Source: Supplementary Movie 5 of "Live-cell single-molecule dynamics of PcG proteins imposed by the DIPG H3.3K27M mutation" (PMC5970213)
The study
The authors use live-cell single-molecule tracking to measure how Polycomb proteins bind to chromatin and search for their sites in the nucleus, and what a histone H3.3 mutation found in childhood brainstem gliomas does to this.

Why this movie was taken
It is an example of the raw tracking data for Eed, a core subunit of Polycomb repressive complex 2. Wild-type mouse embryonic stem cells stably express HaloTag-Eed at a basal level. Only a small subset is labelled, with the dye JF549 (shown in green), so that spots can be followed as single molecules. Imaging uses inclined thin illumination (HILO) with a 30 ms exposure. Single panel; no cell or nuclear outline is marked. Scale bar 2 µm. 200 frames; the printed clock runs from 00:00 to 39:30 with no unit. This is probably seconds, as the paper's 30 ms exposure plus 170 ms dark-time setting would give about 40 s, but the frame interval is not stated for this movie.

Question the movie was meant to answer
How do individual Eed molecules behave over time in living cells, in position, movement and how long each spot remains visible?

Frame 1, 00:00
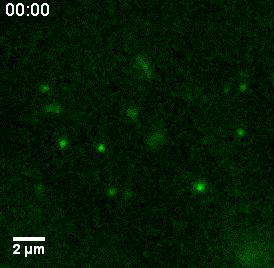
Eed is a core subunit of Polycomb repressive complex 2 (PRC2), which also contains Suz12 and the methyltransferase Ezh2 or Ezh1 and keeps developmental genes silent in embryonic stem cells by methylating histone H3 at lysine 27. From other work, Eed's β-propeller recognises H3K27me3, and this stimulates the enzyme and helps the mark spread. To do this, PRC2 must search the nucleus, alternating between diffusion and chromatin contacts that range from brief to longer-lived. The movie probes that search: only a few HaloTag-Eed molecules carry JF549, so each can be followed while most Eed stays dark.

At the start, labelled Eed already seems to be in mixed mobility states. Roughly half a dozen molecules form compact spots, so they barely moved during the 30 ms exposure and are probably held on chromatin. Others are smeared over about a micrometre, including an elongated streak, as expected of molecules diffusing at a few µm² per second, though defocus can also broaden a spot. The brightest spot may be a well-focused molecule or more than one dye. The hazy corner is probably out-of-focus fluorescence, perhaps from a neighbouring cell. One frame cannot establish binding; that needs spots that persist in place.

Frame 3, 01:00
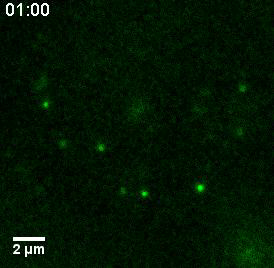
Some Eed molecules now look chromatin-held because they stay in place: five compact spots, including the brightest, keep their positions to within about 0.1-0.2 µm over one clock unit. One unit is two frames and probably only about 60 ms, because companion movies from this study print the same clock in milliseconds, advancing 30 ms per frame. Even in that time, a complex diffusing freely at a few µm² per second would typically have moved about a micrometre. Two of the five dim without shifting, which could be slight axial chromatin motion or dye fluctuation, so it does not show release.

Other Eed molecules keep searching. The elongated streak fades and is gone, probably because that molecule left focus, though bleaching is possible. The central molecule sharpens briefly, then becomes a haze nearby, like a pause or a focus change followed by diffusion.

Two sharp spots appear where blurred ones had been: one at the lower centre, about 1 µm from a faint earlier spot, and one at the left. Both are candidate captures from diffusion to binding, but neighbouring molecules make their identities uncertain. They must stay put to count.

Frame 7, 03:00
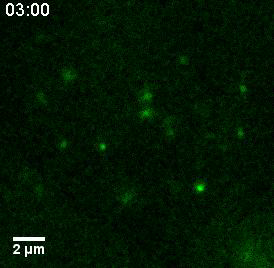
The same five Eed molecules are still in place, including the brightest, each within about 0.2 µm of its 01:00 position. That strengthens the case that they are bound, presumably in PRC2 complexes and moving only with the chromatin. The dim left-hand one brightened and faded again without leaving, so its earlier dimming was not release.

The two candidate captures fail the test. Within half a clock unit both sharp spots are gone, and smeared streaks lie within about a micrometre, as if each Eed had paused only briefly and resumed diffusing, though a different molecule could have made either streak.

Two other Eed molecules settle near the centre by 02:00. The lower stays within about 0.25 µm up to 03:00, so it is a better candidate for short-lived binding. The upper moves little at first, then shifts roughly 0.6 µm and blurs. That is more than its bound neighbours move, so it probably loosened or released, unless one molecule replaced another.

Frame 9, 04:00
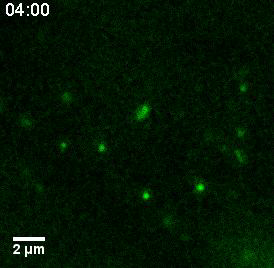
PRC2's two behaviours separate further here, with a stable set of held Eed molecules among others that keep searching. The same five compact spots, including the brightest, stay within about 0.1 µm, consistent with chromatin binding that has now lasted through 04:00.

The central pair does not hold. By 03:30 the lower molecule's site is empty, and a single bright spot lies about half a micrometre away, between the two former positions. It is followed by an elongated smear back near the lower site, so that stay lasted only about one clock unit from 02:00. One molecule moving locally between weak contacts could do this, but so could two overlapping ones.

At the lower centre, a blurred Eed signal becomes more compact and then, about 0.9 µm further on, sharp and bright. This is a possible new capture, though its identity across that jump is uncertain and it has been sharp for only one frame. Blurred molecules at the left and a new streak near the right-hand bound pair show that diffusion continues.

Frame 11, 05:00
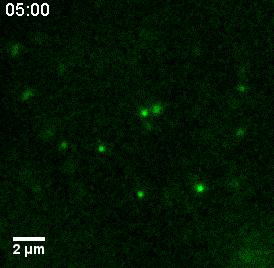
PRC2's held Eed fraction persists: the five long-lived spots, including the brightest, stay within about 0.1 µm, extending their apparent chromatin binding to 05:00.

The lower-centre capture now looks stronger, because this Eed molecule stays sharp in three consecutive frames. It moves only about 0.15 µm by 04:30 but then about 0.35 µm, more than its bound neighbours. It may be on a more mobile chromatin segment, or it may have let go briefly and rebound nearby; either way, it is less firmly placed than the five.

In the centre, the smear gives way to two compact Eed spots about 0.8 µm apart. This favours the earlier two-molecule explanation, although a newcomer could have joined one molecule. The left one holds within about 0.1 µm, whereas the right one shifts about 0.25 µm and blurs, suggesting weaker restraint or defocus.

The streak near the right-hand pair lingers as a haze, then vanishes, probably by leaving focus. Blurred molecules at the left keep changing places, consistent with continued searching.

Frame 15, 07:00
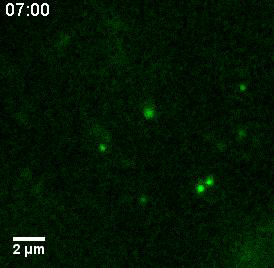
PRC2's held fraction is mostly intact: four of the five long-lived Eed spots, including the brightest, stay within about 0.2 µm. The dim left-hand one almost fades by 05:30, returns at the same site, and is missing at 07:00. Because it has faded and returned before, this one-frame gap does not show release.

A sharp second Eed spot appears about 0.7 µm from the brightest only at 07:00. It is probably a newcomer binding or entering focus, since the brightest keeps its place without clear dimming, but it must persist to count.

The central pair reverses the 05:00 reading: the left molecule shifts and gives way to haze, probably loosening or release, while the right one holds from 05:30 to 06:30. By 07:00 the single spot lies about 0.5 µm away, so this molecule, too, may have let go and rebound, or been replaced.

The lower-centre Eed dims and wanders but ends only about 0.4 µm away, suggesting weak local tethering or mobile chromatin rather than free diffusion.

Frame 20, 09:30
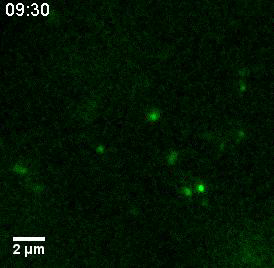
PRC2's stable fraction holds at four clear sites: these long-lived Eed spots, including the brightest, keep their places within about 0.2 µm, extending their apparent binding to 09:30. The dim fifth molecule's site stays empty from 07:00, so its loss is no longer a one-frame flicker, although release, bleaching and defocus all remain possible. A faint far-left Eed, about 3 µm from that site and present since the start, is a separate molecule that also stays in place.

The newcomer beside the brightest fails the test for stable binding. It shifts and blurs by 07:30, then the brightest spot broadens at 08:30 and elongates at 09:00, and a separate spot lies on its opposite side by 09:30. One Eed molecule probably crossed past the bound one, staying within about 1.1 µm, as if slowed by brief local contacts, although successive visitors could look the same. Their overlap need not mean they interact.

The central Eed stays sharper in place than before, drifting about 0.3 µm in total, so loose tethering or mobile chromatin fits. The lower-centre Eed holds to 07:30 and is gone by 08:00; release, defocus and bleaching all remain possible. New blurred molecules show continued searching.

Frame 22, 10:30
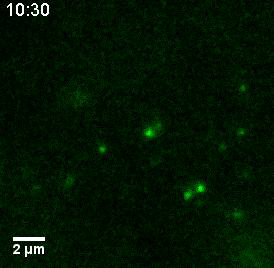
PRC2's stable fraction persists: the four clear long-lived Eed spots, including the brightest, stay within about 0.15 µm, extending their apparent binding to 10:30. The missing fifth molecule does not return. The faint far-left Eed keeps its own site about 3 µm away, probably also bound but dim.

The visitor beside the brightest Eed now behaves more like a bound molecule. It shifts about 0.2 µm by 10:00, then stays within about 0.1 µm and sharpens, so it is a candidate for short-lived binding at a separate site about 0.9 µm away.

The central Eed no longer fits stable loose tethering. At 10:00 its single spot gives way to two touching signals and a third nearby, and by 10:30 a bright spot with a dim tail lies about 1 µm from the 09:30 position. The molecule may have released and rebound, but several Eed molecules passing through the same region are equally plausible.

At the lower centre, a compact Eed appears only at 10:00, consistent with a brief contact or passage through focus.

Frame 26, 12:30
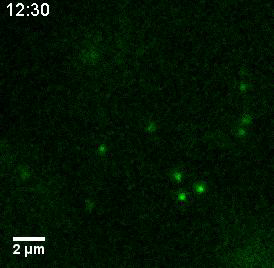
PRC2's four clear long-lived Eed molecules, including the brightest, stay within about 0.1 µm, extending their apparent chromatin binding to 12:30.

The visitor stays sharp beside the brightest but moves steadily away, widening their separation from about 0.9 to 1.3 µm. It shifts about 0.4 µm in four frames, probably about 120 ms, which is too slow for free diffusion yet much more than its bound neighbour moves. Repeated weak contacts would fit, and so would a more mobile chromatin segment. A third sharp Eed joins them only at 12:30, so its binding is untested.

In the centre, two sharp Eed spots about 1 µm apart, plus a separate haze, appear together at 11:00, which favours several molecules over one hopping. The brighter one holds within about 0.25 µm to 11:30; by 12:00 only a dimmer, blurred signal remains about 0.3 µm away, so loosening, defocus or replacement could explain it.

Near the right-hand pair, a faint Eed keeps its place until 12:00 and is missing at 12:30, possibly a short-lived binding just out of focus.

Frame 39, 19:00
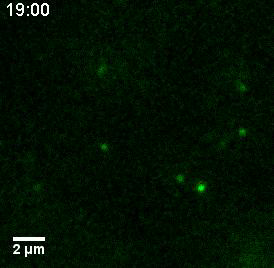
PRC2's stable fraction still holds: the four clear long-lived Eed molecules, including the brightest, stay within about 0.2 µm, extending their apparent chromatin binding to 19:00.

The brightest one's two neighbours now differ. The newcomer of 12:30 shifts about 0.2 µm, then stays within about 0.15 µm to 19:00, though its brightness wavers. It therefore passes the persistence test and looks stably bound. The visitor first settles too, staying within about 0.25 µm from 13:00 to 16:30. It then steps about 0.4-0.5 µm outward at 17:00 and again at 17:30, dimming to about half, and is gone by 18:00. Steps before the loss favour loosening and release, although bleaching or defocus could also have ended its track.

Elsewhere, contacts look brief. In the centre, a sharp Eed appears at 14:00 and is gone by 15:00. Between the right-hand pair, one is present at 13:30, absent at 14:30 and back nearby by 15:30, suggesting repeated visits or focus changes.

A faint Eed recurs at one site near the lower right-hand molecule, so its absence at 12:30 was probably not release.

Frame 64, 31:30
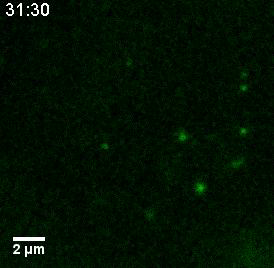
PRC2's stable fraction outlasts most other contacts: the four long-lived Eed molecules stay within about 0.1-0.3 µm, extending their apparent chromatin binding to 31:30. The brightest dims and broadens late without moving, which suggests slight defocus rather than release.

Its neighbour, judged stably bound at 19:00, holds within about 0.2 µm to 27:00, shifts about 0.4 µm at 27:30 and again at 28:00, and is gone by 28:30. It had therefore stayed for about 16 clock units, probably about 1 s. The shifts favour loosening before release, but bleaching or defocus could also have ended the track.

At the lower centre, an Eed appears at 22:00, sharpens, and stays within about 0.4 µm from 23:00. It fades at 25:30, sharpens again from 27:00 to 29:00, then leaves only a faint signal. This fits binding on chromatin that moves in and out of focus. A faint Eed beside the upper right-hand molecule keeps its site, perhaps also bound but dim or off focus.

Elsewhere PRC2 keeps searching: a streak touches the brightest at 21:00 and has separated from it by 21:30, and left-hand Eed spots rarely recur in place. The spot that first becomes clear at 31:30 is untested.

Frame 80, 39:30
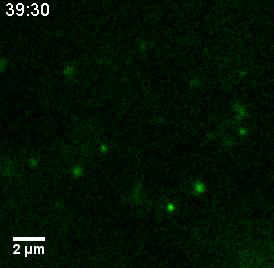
PRC2's most stable Eed fraction shrinks. Three of the four long-lived molecules, including the brightest, stay within about 0.2 µm to 39:30, so their apparent residence reaches back to 00:00. The upper right-hand one wavers in brightness from 36:00, shifts about 0.4 µm at 37:30 while still sharp, and is gone at 38:00. Its faint neighbour about 1 µm away keeps its place, arguing against a shift of the whole region's focus. The step before the loss favours loosening and release, though bleaching or local axial motion could also contribute, and the later haze nearby need not be the same molecule.

The spot of 31:30 fails the persistence test, replaced by a streak about 0.5 µm or more away at 32:00; the faint lower-centre Eed is last seen at 32:30. Elsewhere, a blurred Eed at 37:00 gives way to a sharp one about 0.4 µm away, which holds within about 0.2 µm from 38:00 to 39:30, a candidate capture if it is one molecule. In the centre, a bright Eed at 36:30 is elongated at 37:00 and then lies more than 1 µm further on in each of the next two frames, a likely diffusing molecule. Such movement shows that PRC2 is still searching at 39:30.

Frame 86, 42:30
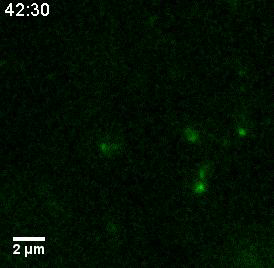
PRC2's held fraction persists while other Eed molecules keep searching around it. The brightest Eed, the one left of centre and the compact right-hand one stay within about 0.1-0.2 µm to 42:30, consistent with continued chromatin binding. The left-of-centre Eed has haze beside it at 40:30 and 41:00 and a hazy tail at 42:30, more likely from passing molecules than release.

A sharp Eed about 2.2 µm from the brightest dims in place by 40:00 and is gone by 40:30, leaving unbinding, bleaching and defocus all possible. Compact signals then appear about 1.4 µm from the brightest at 41:00 and 41:30, but at sites 1.3 µm apart, and a streak lies on its opposite side at 42:30. Brief pauses between jumps, or separate visitors, fit better than one stable contact. In the upper centre, haze gives way to an untested compact spot about 2 µm away.

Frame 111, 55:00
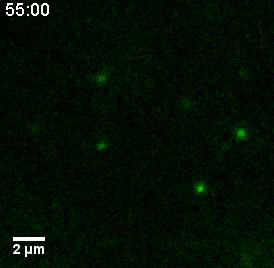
PRC2's three most persistent bright Eed molecules outlast several short-lived visitors: the brightest and the compact right-hand one stay within about 0.1-0.2 µm and the left-of-centre one within about 0.3 µm to 55:00. Even the right-hand one, overlapped by haze at 46:30, remains in place, so a passing molecule probably did not displace it. Its brighter signal at 55:00 suggests better focus or a second molecule. Faint Eed signals near both right-hand sites also keep their places, perhaps bound but dim.

Elsewhere, contacts are shorter. The compact spot noted at 42:30 has already left its site by 43:00. A dimmer Eed about 1.1 µm away recurs at one site and grows fainter after about 50:00, so release, bleaching or defocus could each explain it. At the lower centre, Eed is blurred at 49:00, then sharp within about 0.5 µm from 49:30 to 51:30, smeared around 52:30-53:00, sharp again about 1 µm away at 54:00, and gone by 55:00. This resembles search interrupted by a short binding and a further pause, but separate visitors could look the same. An upper-right Eed likewise stays within about 0.2 µm only from 49:30 to 51:00. Far-left spots shift by 0.3-1 µm. The upper-left spot at 55:00 is untested.

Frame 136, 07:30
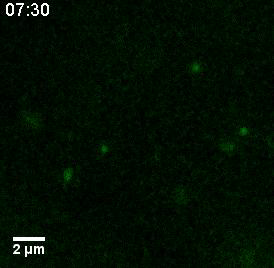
PRC2's held fraction loses its brightest Eed, which keeps its site within about 0.1 µm, is still bright at 02:00 and is gone one frame later, at 02:30, leaving no signal behind. Such an all-or-none loss is what a single dye molecule would do. With no clear fading or shift beforehand, abrupt bleaching or quick release fits better than slow defocus. The left-of-centre and right-hand Eed stay sharp within about 0.3 µm, arguing against a shift of the whole focal plane. A bright compact Eed about 0.9 µm from the empty site at 04:30 lasts one frame and cannot be identified as the same molecule.

Before that loss, an Eed smear lies about 2 µm from the brightest at 57:00, the area is empty until a sharp spot appears at 59:00, and this is blurred by 59:30, more like successive brief pauses or visitors than one stay. Haze on the opposite side is seen from 56:30 to 57:30 and again at 59:00, but not at 58:00-58:30, so it too comes and goes. The upper-left spot of 55:00 has left its site by 57:00. An upper-centre Eed, by contrast, holds within about 0.1 µm from 06:00 to 07:30, a new binding candidate.

The clock wraps after 59:30, so these last times follow 59:30. At about 30 ms per frame, the brightest had stayed for nearly 4 s.

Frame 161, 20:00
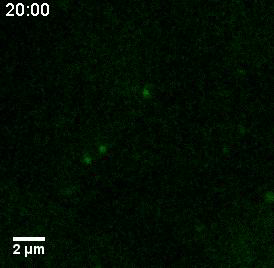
PRC2's held fraction gains and then loses a member, showing a stay between passing contacts and the most persistent binding. The upper-centre Eed present since 06:00 holds its site within about 0.1 µm, still bright at 14:30, blurs and dims at 15:00, and is gone by 15:30, when a dim spot lies about 0.7 µm away. It therefore looks chromatin-bound for about 9 clock units (probably about 0.6 s), and the blurring before its loss favours loosening and release, though defocus remains possible.

The left-of-centre Eed stays within about 0.2 µm throughout, even with a hazy signal beside it at 18:00. The right-hand Eed holds equally well to 18:30. At 19:00 its site dims while a brighter compact spot lies about 0.4 µm away, and from 19:30 only a faint signal, roughly a quarter as bright, remains at the original site. A fall this sudden fits release or bleaching, with a second, dimmer emitter left there, better than gradual defocus. The sharp left-of-centre Eed argues against a whole-plane focus shift. The faint upper-right Eed keeps its site.

Elsewhere, searching continues with short stays: an upper-centre Eed stays within about 0.5 µm from 12:30 to 14:30, a bright one at 16:00 is gone by 16:30, and a lower-left pair at 18:00 gives way to one spot that lingers within about 1 µm to 20:00, with identity uncertain.

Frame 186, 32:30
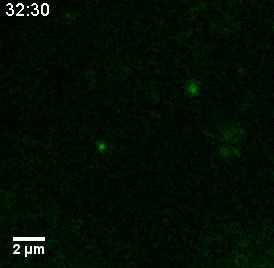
PRC2's stable binding is now seen brightly in only one molecule: the left-of-centre Eed stays sharp within about 0.15 µm. If it is the same molecule throughout, its site has been occupied for about 92 clock units (about 5.5 s at 30 ms per frame). Dimmer Eed signals also hold their places: the faint upper-right one, the remnant at the old right-hand site within about 0.1 µm, and another about 1.5 µm from it within about 0.3 µm. Their lack of movement fits bound molecules that are dim or slightly off focus. Brighter spots near them at 24:00 and 24:30 are gone by 25:00, as expected of a visitor, and haze surrounds the two right-hand sites at 32:30.

Shorter stays continue around them. The lower-left neighbour lingers to 21:00 and is gone by 21:30. At the lower centre, a bright Eed appears at 25:00 and an Eed signal stays within roughly a micrometre until 31:00, often dim, switching between compact and elongated; this fits one molecule slowed by repeated local contacts, or separate visitors. In the upper centre, one Eed recurs within about 0.5 µm from 21:00 to 23:00, and another appears at 31:00 and stays within about 0.5 µm to 32:30, a loosely held candidate.

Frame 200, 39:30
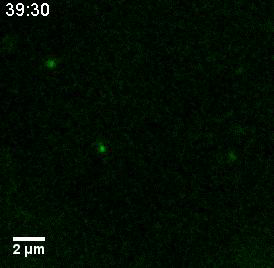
PRC2 ends the movie with one bright, exceptionally long-lived Eed molecule, one newer candidate capture and others still searching. The left-of-centre Eed stays sharp within about 0.15 µm. If it is one molecule, its site has been occupied throughout, about 99.5 clock units (6 s at 30 ms per frame). That is a lower limit on its binding, because the recording ends before it leaves.

At the upper left, a compact Eed first appears at 34:00, shifts about 0.6 µm by 36:00, then stays within about 0.2 µm to 39:30. This fits a loose contact or mobile chromatin followed by firmer binding, though replacement is possible.

The upper-centre Eed holds to 33:00 and is gone by 33:30. A streak then lies nearly 3 µm away, too far for an easy jump in one 30 ms frame, so it is more likely another molecule. A second streak crosses the lower centre at 36:00. Three dim Eed signals on the right still keep their places: the upper-right one seen since the start, the remnant at the old right-hand site, and a third about 1.5 µm from it that brightens at 39:30. Dim or slightly defocused binding fits their persistence.

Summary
Eed helps PRC2 find and hold chromatin, and from other work its recognition of H3K27me3 stimulates the methyltransferase (PMC5224880). Sparse labelling here shows Eed molecules in two broad behaviours, with intermediates. Times below count through the clock wrap, to 99:30. Companion movies print the same clock in milliseconds, so each frame is probably 30 ms and the whole movie about 6 s, not 40 s.

Some molecules stay compact within about 0.1-0.3 µm and look chromatin-bound. Of five at the start, the dim left-hand one is lost at 07:00, the upper right-hand one at 38:00 after a 0.4 µm step, the brightest abruptly at 62:30, and the lower right-hand one drops at 79:00-79:30 to a dim remnant. The left-of-centre one lasts to the end, as does a dim upper-right one.

Other Eed molecules appear as streaks or haze, or sharpen for only a few frames, as expected of search with brief contacts. Intermediate stays last about 8-16 units, probably 0.5-1 s. Clear spots become fewer over the movie, probably partly through JF549 bleaching, so this need not mean PRC2 is leaving chromatin.

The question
The movie answers it partly. Position and movement are clear for well-isolated molecules: to 62:00 the brightest and left-of-centre Eed barely move, while blurred neighbours are replaced. Visibility ranges from one frame to the whole movie. Eed also behaves between the study's two controls: about 44% of its clear signals are found again within 0.1 µm in the next frame, against 78% for histone H2A and 25% for freely moving HaloTag-NLS, although a few long-lived spots weigh heavily in this count.

How long Eed stays bound is not settled. Disappearance could be release, bleaching or defocus, crossings make identities uncertain, and the recording is too short: in earlier work from similar experiments, stably bound Cbx7 stayed about 7 s, measured with 170 ms dark gaps to spare the dye (PMC5056789). No nuclear outline or H3K27me3 marker shows where these sites lie.

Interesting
First, molecules end differently. The brightest vanishes in one frame without moving, whereas its 12:30 neighbour, the upper right-hand Eed and an intermediate upper-centre stay shift or blur before they go. The first looks more like bleaching, the others more like release. Confidence is moderate; varying the dark time, with H2A as a bleaching control, would separate them.

Second, a visitor near the brightest Eed moves outward from about 0.9 to 1.3 µm between 10:30 and 12:30, settles within 0.25 µm to 16:30, then steps away and is lost by 18:00, like weak contacts, brief binding and release. Separate arrivals within 2 µm of the brightest are no commoner than elsewhere in the field (nine, against a typical eight), so this gives no sign of a capture hotspot. Confidence is moderate that its motion is restrained, low on the cause; tracking a labelled locus or histone alongside Eed would help.

Third, dim signals on the right hold fixed sites, one for the whole movie and one left where the bright right-hand Eed was lost. They could be bound Eed that is dim or off focus, or fluorescence that is not Eed. Confidence is low; three-dimensional tracking, a dye-only control and an Eed aromatic-cage mutant that cannot bind H3K27me3 would tell.

